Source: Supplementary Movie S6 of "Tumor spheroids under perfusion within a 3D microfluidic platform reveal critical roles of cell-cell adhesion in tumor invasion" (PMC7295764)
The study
The authors embed tumor spheroids in 3D type I collagen (1.5 mg/mL) inside a microfluidic device, pump medium slowly through the gel to imitate interstitial flow, and compare spheroids with and without flow. Spheroids are made from a 1:1 mix of two human breast lines: metastatic MDA-MB-231 and non-tumorigenic MCF-10A epithelial cells.

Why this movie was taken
It follows the MCF-10A cells of one co-culture spheroid with flow on (2.0 µm/s); a separate movie shows the no-flow control. Red is a dTomato variant expressed by MCF-10A cells, so it marks where these cells are. The MDA-MB-231 cells (EGFP, green) are part of the spheroid, but their channel is not shown. Single panel, widefield fluorescence, 10X objective, middle plane of the spheroid. One image every 20 min for about 36 h, with time zero when flow was started; no printed clock. Field 420 × 420 µm (about 1.3 µm per pixel); no scale bar. The flow direction in the image is not stated.

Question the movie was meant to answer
How do the MCF-10A cells of a co-culture spheroid behave, in arrangement, shape and movement, over 36 h under interstitial flow?

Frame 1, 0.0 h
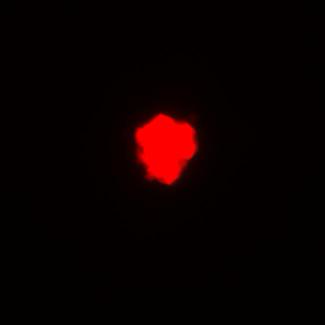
The MCF-10A cells begin as one compact, cohesive mass, roughly 80 by 90 µm, with no dTomato-positive cell detached in the surrounding collagen. From other work, these non-tumorigenic epithelial cells hold together through E-cadherin junctions coupled to cortical actin, whereas the mesenchymal-like MDA-MB-231 cells adhere weakly to one another and invade collagen readily. In mixed spheroids, such a difference in cohesion and cortical tension often gathers the epithelial cells into a core with the carcinoma cells around it. The two-channel movie of this same spheroid shows such sorting, but lopsided: MDA-MB-231 cells wrap about two thirds of the MCF-10A margin as a crescent and overlap much of the mass in the widefield image, leaving one flank bare.

The outline is lobed and angular rather than smooth, probably because individual cells bulge at the margin and MDA-MB-231 cells indent it; no long protrusions are evident. Saturated signal, with out-of-focus light added, hides cell borders and any gaps inside.

Flow has only just started, so this is the baseline. Interstitial flow can load integrins and the matrix, apply weak shear, and skew secreted chemokines and proteases around cells. The test is whether these cues, together with invasive neighbours that can remodel collagen, loosen the MCF-10A cells and draw them outward, or whether their junctions keep them together.

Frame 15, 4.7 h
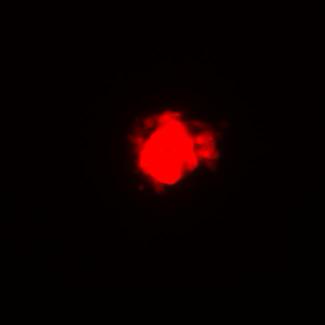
The MCF-10A population is separating into a cohesive core and a looser rim. For about the first 2.5 h the mass stays compact and only reshapes, apart from a tiny speck off one edge that is too small to be a whole cell. Around 3 h its margin becomes ragged, and by 4 h dimmer, roughly cell-sized bodies lie outside the core. The largest group now reaches about 25-30 µm beyond one flank, while the core has become smoother and more rounded.

The delay and the several exit sites argue against simple washing-off by flow. More likely, rim cells are gripping collagen and weakening their contacts, or are being pulled or carried by invading MDA-MB-231 cells. In the two-channel movie those cells already stretch into the collagen by about 3-4 h, yet the largest MCF-10A group leaves on the flank they left bare at the start, so being carried cannot be the whole explanation. Core contraction, driven by cortical actomyosin, could also squeeze out or leave behind weakly attached cells. Some rim bodies could be fragments, since individual borders are unresolved.

The outgrowth is lopsided, but without the flow direction it cannot be called upstream or downstream.

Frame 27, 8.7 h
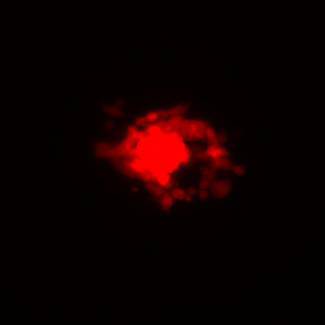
The MCF-10A cells are now dispersing in earnest, and the core is giving up cells to the rim. The flank group spreads into a beaded arc, while from about 6 h separate elongated bodies appear on the opposite side, and by 8.7 h a tapered strand reaches roughly 50 µm from the core there. Stretched shapes and slow advance of the outer edge (around 4-8 µm/h) fit cells gripping and crawling through collagen better than passive carriage in 2 µm/s flow. Exit on several sides also weakens a purely flow-directed explanation, although flow could still promote motility.

The arc stays chained, suggesting that some junctions survive and that many cells leave as loose groups. After 7.4 h a gap opens between core and arc as the arc moves out and the core's facing edge draws back. The two-channel movie shows MDA-MB-231 cells packed into this gap from 7.7 h, so the carcinoma cells sit between core and arc and may help part them. The bright core has narrowed to about 70-75 µm, through cell loss, contraction or both.

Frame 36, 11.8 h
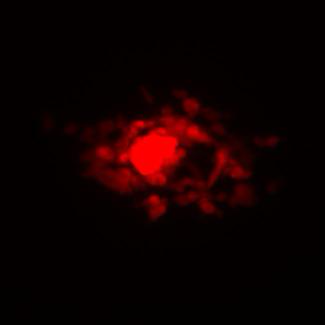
The MCF-10A cells have moved from leaving in loose groups to scattering, many of them now as single cells. The arc is breaking into separate bodies, and the most distant faint ones lie about 110 µm from the core edge on one side and slightly farther on the arc side. The leading edge on the first side advanced at about 25-30 µm/h between 9.4 and 10.8 h, faster than before, then slowed to about half that.

A star-shaped cell beside the core extends spikes, lengthens and rounds up again, as expected of protrusion and retraction driven by actin and myosin.

Spread is becoming axial: the population spans about 300 µm one way but only about 170 µm across. Flow, aligned collagen or tracks cut by MDA-MB-231 cells could set this axis, but exit at both ends argues against one-way drift.

The saturated core has shrunk to about 60 µm, consistent with cell loss, though thinning or bleaching could contribute. Thin, curved cells now border the persistent gap. In the two-channel movie the MDA-MB-231 cells that filled it have drawn to its lower part and edges, leaving much of it without either label, so these cells line an opening in the collagen rather than wrap around a carcinoma cell.

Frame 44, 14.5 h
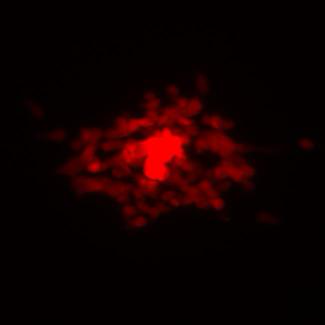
The MCF-10A core is now breaking up: it is feeding the rim and dividing into joined lobes instead of shrinking evenly. A bright arm stretches from one flank at 13.1-13.5 h and by 14.1 h is a dimmer cluster, while a waist narrows between a lobe about 50 µm wide and one about 28 µm. Loss of cell-cell junctions under traction from departing cells probably drives this, although unseen MDA-MB-231 cells could be wedging in.

The dispersed population has grown to about 370 by 200 µm, still longest along the same axis. On the side away from the gap, cells stretch into roughly parallel strands, as expected along shared collagen fibers or tracks. On the arc side, one leader elongates, then compacts farther out, averaging about 18 µm/h, which fits crawling. The opposite leader manages about 8 µm/h, so the ends differ, but one cell per side cannot show a flow bias.

The gap is partly filling, with MDA-MB-231 cells moving back in according to the two-channel movie, and the thin cell bordering it is no longer distinct, so this opening in the network is temporary.

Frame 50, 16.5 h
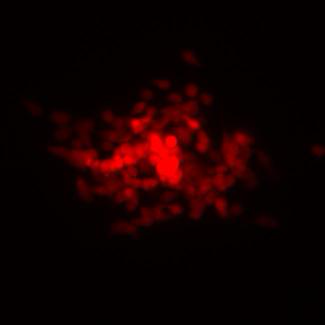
The MCF-10A core is being drawn out into a chain of cells. Its flank arm thickens and advances about 7 µm/h from 14.8 to 16.1 h, toward a bright cell that barely moves, and by 16.5 h a beaded strand links core to rim and ends in a tapered tip. This fits cells following one another while still attached, with traction from the front and perhaps a shared collagen track.

The waist did not pinch through as I had suggested; it broadens by 15.5 h. The core instead opens at one end around 16.1 h, where a rounded, cell-sized body stands out, probably as junctions loosen. Rounding before division is possible, but no division is seen.

Spread is now at least 385 by 240 µm. The farthest arc-side cell reaches the field edge by about 16.1 h, so growth along the axis is cut off, and the widening across it comes mainly from one outlier. That cell moves out by about 35-40 µm within 40 min, then stalls and drifts back, while the other leaders move slowly or stay put. Such uneven, reversible movement fits active migration better than uniform drift in the flow.

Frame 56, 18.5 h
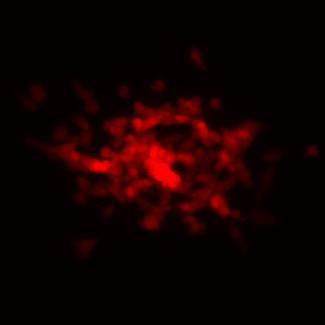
The MCF-10A core continues to dissolve as its links to the rim turn over. The rounded body at its open end stretches out from 17.2 h, and by 17.8 h a thin bridge joins the core to a bright rim cell, then breaks up. No daughter pair appears, so junction loosening and crawling fit better than division. The beaded chain dims and separates near the core from 17.2 h, while its tapered tip advances about 14 µm/h; its cells probably pull faster than their contacts can hold. The saturated core is now mostly one oblique lobe about 50 µm long.

From 17.5 h, cells line up around a dark pocket roughly 45 by 18 µm beside the core. The two-channel movie shows a long, thin MDA-MB-231 cell stretched through it, so the MCF-10A cells here are arranged around a carcinoma neighbour.

The outliers widen the envelope across the axis, to about 385 by 270 µm. One cell leaves a strand and travels about 55 µm in 2 h, while another outlier mainly reorients and the farthest arc-side cell drifts back about 8 µm. Such mixed motion again argues against simple carriage by flow.

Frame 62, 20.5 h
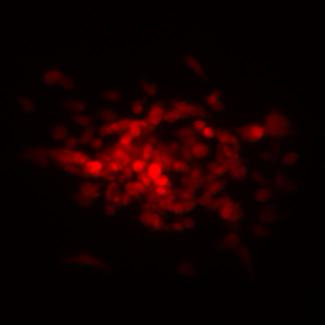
The MCF-10A core is coming apart into individual cells. Its upper part dims by about 19.2 h, the remaining lobe shrinks, and by 20.5 h it resolves into a few rounded, cell-sized bodies within a dimmer network, as expected if junctions fail and cells leave. Some may simply have left focus.

On the arc side, a broad wedge stretches, pulls free of the rim around 19.5 h and becomes a dim leader with a brighter follower, its front advancing about 18 µm/h. Nearby, the former farthest cell moves about 30 µm back toward the spheroid, mostly after 19.9 h. Such opposed motion fits active crawling, not carriage by flow. Another cell leaves the rim across the axis, covering about 40-45 µm in the first hour before slowing, and a distant outlier stretches to about 60 µm. These outliers make the envelope rounder, about 360 by 290 µm, but the population as a whole keeps its axis, spread about 1.6 times as far along it as across.

The chain bordering the pocket fragments. There, a compact bright body at 20.2 h appears as two small round ones at 20.5 h, possibly a division.

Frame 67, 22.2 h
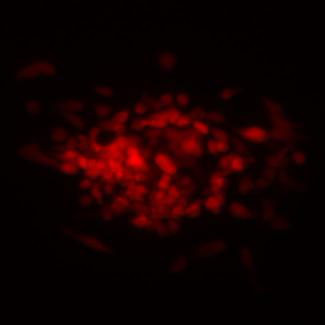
The remnant of the MCF-10A core is giving way to loosely connected clusters around open pockets. The last bright central bodies dim from about 21.2 h. By 22.2 h one stretched cell, about 30 µm long, stands apart from the cluster on the flank away from the arc, which has itself brightened, perhaps through crowding or a shift in focus. Cells now ring a wide, dimmer central area. A round dark hole about 20 µm across, clear from 21.2 h, persists among the cells. By 22.2 h the two-channel movie shows no MDA-MB-231 cell filling it, only one pressed against its rim, so cleared matrix, fluid or a cell out of focus is likelier.

The two round bodies separate from about 14 to 22 µm by 21.2 h, and one then elongates, strengthening the case for division.

Overall spread barely grows, yet outliers keep moving. One makes a sideways burst of about 35 µm between 20.9 and 21.5 h, then rounds up; another moves about 26 µm outward, and a spindle-shaped cell returns about 23 µm toward the spheroid. The arc-side leader stops advancing and stretches sideways. Such stop-and-go, differently directed motion again fits crawling rather than uniform carriage by flow.

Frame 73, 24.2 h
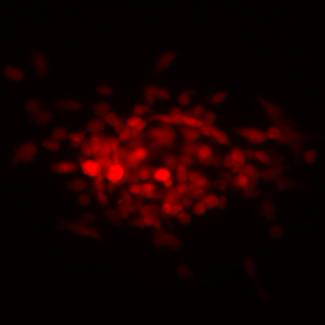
The last dense MCF-10A cluster, on the flank away from the arc, is loosening into individual cells, extending the loss of cohesion beyond the old core. It resolves into rounded bodies from about 23.6 h, leaving two very bright round cells by 24.2 h. The stretched central cell also rounds up by 22.9 h and looks two-lobed at 23.9 h. Detachment, division and early death are all possible; no clear daughter pair separates.

The round dark hole closes by about 23.2 h and cells repopulate the dim central area. These pockets are therefore transient, as expected when cells keep rearranging.

A long outlier resolves by 22.5 h into two bodies, later about 35 µm apart. With no rounding beforehand, two cells that had traveled in tandem seem likelier than division. Another outlier moves about 55 µm along and back toward the spheroid while a neighbor moves outward, again fitting crawling better than uniform carriage. Spread reaches about 400 by 320 µm.

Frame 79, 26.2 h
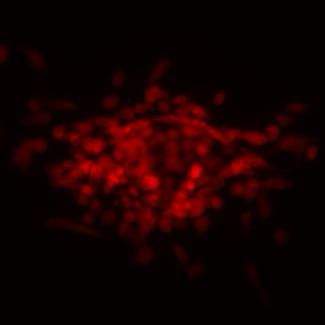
The MCF-10A population no longer has a dominant dense core; its cells now form an open network in which most bodies can be told apart. The bright round cells fade at different times, the middle one by 24.6 h, the central one by 24.9 h and the flank one only by 26.2 h, when two smaller bodies about 12 µm apart take its place. On the arc side another cell rounds into a very bright sphere at 24.6 h and gives way to two bodies about 17 µm apart by 24.9 h. Mitotic rounding and division would explain these two, though without a chromatin marker it is not proven. For the others, daughters cannot be traced in the crowd, and respreading, death or movement out of focus remains possible.

Cells still align end to end. One strand connects to the arc-side rim by about 25.2 h, and a curved strand about 70 µm long is clearest beside the center at 25.6 h, then blurs by 26.2 h. Residual junctions, collagen tracks or unseen MDA-MB-231 cells could guide them.

At the margin, one broad body resolves into two by 25.6 h, about 47 µm apart by 26.2 h; either division or separation of overlapping cells is possible. Outliers still leave in different directions, one reaching the field edge, so the visible spread underestimates dispersal.

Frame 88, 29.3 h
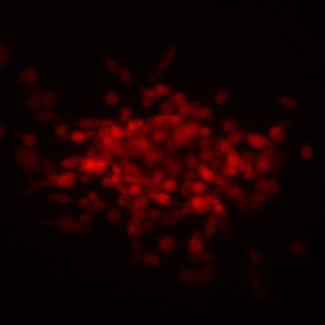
The MCF-10A population is now rearranging as a loose network more than expanding: its overall spread stays near 400 by 320 µm while cells exchange places inside it and a few still leave. The strand linking center to rim breaks into separate, blunter bodies from about 27.3 h, leaving a shorter strand near the center by 28.9 h, so end-to-end alignment is temporary, probably because weak contacts and tension keep turning over.

Across the long axis, one rounded cell moves about 30 µm away from the network between 27.6 and 29.3 h, while its neighbor advances only about 10 µm. Another cell travels about 50 µm by 28.3 h to the rear of an elongated outlier, then stalls, suggesting a shared collagen track. A distant spindle instead rounds up and drifts sideways. Such differing speeds again fit crawling better than uniform carriage.

A narrow dark slit is clear among the cells from 26.9 to 28.9 h. In the two-channel movie a rounded MDA-MB-231 cell overlaps its middle while its ends hold neither label, so it is partly the edge of a carcinoma cell and partly open space, not a long cell lying in a track.

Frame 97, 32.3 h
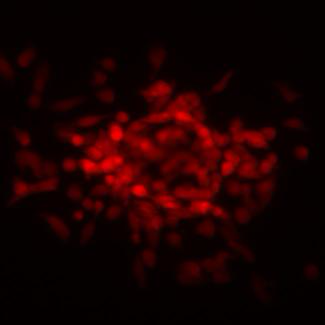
The MCF-10A cells in the former core region are reorganizing into a rough ring around a dimmer interior. An irregular pocket about 30 µm wide opens by 30.3 h and partly fills by 31 h. From 31.3 h, cells along the margin line up end to end, and by 32.3 h slender, curved cells border a region roughly 120 µm across. Residual junctions and tension along the chain could produce this alignment. The two-channel movie adds a neighbour: one arc of the ring runs beside the long, thin process of an MDA-MB-231 cell, while the interior holds only scattered MDA-MB-231 cells, so the ring as a whole does not enclose a carcinoma cluster. Dim MCF-10A cells also remain inside, so this is not an empty, acinus-like lumen; some may lie out of focus.

Farther out, cells switch shape in opposite ways. A rounded outlier starts to taper at about 31.6 h and becomes a spindle some 35 µm long, while a neighboring spindle shortens and rounds by 32.3 h. Such shape switching fits cycles of protrusion and retraction. Two other outliers move about 35 µm outward while another barely moves, so dispersal continues unevenly, with little overall expansion.

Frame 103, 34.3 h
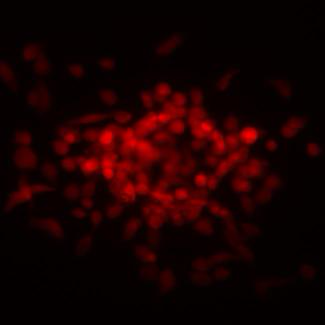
The MCF-10A ring proves short-lived: its slender, curved cells shorten into rounded bodies from about 33 h, and by 34.3 h only beaded arcs remain around irregular dark pockets. Tension along the chain has probably relaxed as contacts turn over, which weakens the idea of cells wrapping stably around MDA-MB-231 cells. Alignment still recurs locally, as an oblique strand about 50 µm long forms just outside the old ring from about 33.3 h.

Beside that strand, an elongated bright body compacts by 33.3 h into a sphere about 20 µm across and stays round for an hour. Mitotic rounding is plausible, but no daughters appear, so detachment or early death remains possible.

Among the outliers, one cell travels steadily outward by about 30 µm in 2 h while two close neighbors stay put, strong evidence against uniform carriage by flow. Another stretches into a spindle and moves about 20 µm outward. Overall spread hardly changes, so dispersal now proceeds cell by cell.

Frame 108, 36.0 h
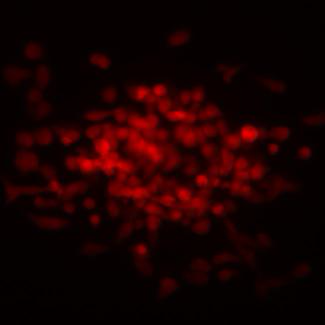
The MCF-10A cells end the movie as a dispersed population that still makes and breaks contacts. The last ring arcs give way to a patchy network, and the oblique strand breaks into rounded bodies by about 35 h. Farther out, other cells line up in a strand roughly 100 µm long, so alignment keeps recurring. Two outliers about 41 µm apart come into contact by about 35.7 h, mostly because one travels about 25 µm while the other barely moves. Conversely, a two-lobed outlier separates into bodies about 50 µm apart, one reaching the field edge. Converging and parting cells again fit crawling, with some adhesion probably retained.

The sphere beside the former strand stays round for nearly 3 h without daughters, making ordinary mitosis less likely than arrest, detachment or early death.

Junctions therefore did not hold the initial 80-90 µm mass together: it spread to at least 400 by 320 µm. In the matching no-flow movie the MCF-10A cells instead keep a dense core to 36 h and send out a few broad, joined strands, although MDA-MB-231 cells invade there too. Dispersal as single cells therefore goes with flow in this pair, but each condition is one spheroid, and the no-flow one starts larger.

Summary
MCF-10A cells normally hold together through E-cadherin junctions and cortical tension, so the balance between cohesion and traction on collagen sets whether they stay or leave. The movie starts with one compact mass, about 80 by 90 µm, that only reshapes for about 2.5 h. The two-channel movie of the same spheroid shows MDA-MB-231 cells wrapped around about two thirds of it. From 3-4 h cell-sized bodies appear outside the mass, most of them on the bare flank, and by 8.7 h chained groups and elongated cells leave on several sides. Scattering as single cells is clear by 11.8 h. The core then feeds the rim, splits into lobes (14.5 h), is drawn into a beaded chain (16.5 h) and resolves into rounded bodies by 20.5 h. By 26 h no dominant dense core remains. Afterward overall spread grows slowly, but cells keep making and breaking strands, rings and contacts until 36 h. Cells probably crawl by cycles of protrusion and retraction while junctions turn over. MDA-MB-231 cells fill some gaps in the MCF-10A network (8.7, 18.5 h) but not all (22.2 h), and may pull cells, clear matrix or open tracks.

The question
Under flow, the MCF-10A cells of this spheroid lose their compact arrangement and disperse (0.0, 14.5, 20.5 h), reaching at least 400 by 320 µm as a patchy network with outliers at the field edge (16.5, 29.3, 36.0 h). They switch between round, spindle and branched shapes. Movement is stop-and-go, up to about 30 µm/h at leading edges with brief bursts of about 50-60 µm/h, and neighbors move differently or oppositely, which argues against uniform carriage by flow. In the matching no-flow movie the MCF-10A cells keep a dense core for 36 h and extend a few broad strands, so loss of the core and single-cell dispersal go with flow in this pair. The movie answers the descriptive question clearly for one spheroid in one plane. It answers only partly beyond that: with one spheroid per condition, of different starting size, it cannot prove that flow caused dispersal, nor show any upstream or downstream bias without the flow direction.

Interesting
1. The population stays axial: from about 9 h to the end it is spread roughly 1.4-1.7 times as far along one axis as across, although outliers make its envelope rounder (370 by 200 µm at 14.5 h, 360 by 290 µm at 20.5 h). MDA-MB-231 cells share the axis. The no-flow mass also becomes about 1.5 times longer than wide, so elongation alone does not point to flow. Confidence in the persistence is good; the cause is a guess. Collagen reflection imaging with the flow axis rotated or reversed would test it.

2. Strands, arcs and tandem cells repeatedly form and break (16.5, 25.6, 32.3, 36.0 h). This could be partial loss of epithelial character with some adhesion retained, or shared tracks; one ring arc ran beside an MDA-MB-231 process (32.3 h). Recurrence is fairly certain, mechanism uncertain. Live E-cadherin imaging, junction-blocking antibody and protease inhibition would separate these.

3. Some rounded cells are followed by two smaller bodies (20.5, 24.9, 26.2 h), as in division, yet one cell stays spherical for nearly 3 h after 33.3 h without visible daughters. Arrest, detachment or early death could explain that sphere; confidence is low to moderate. Chromatin and caspase reporters with confocal stacks would decide.

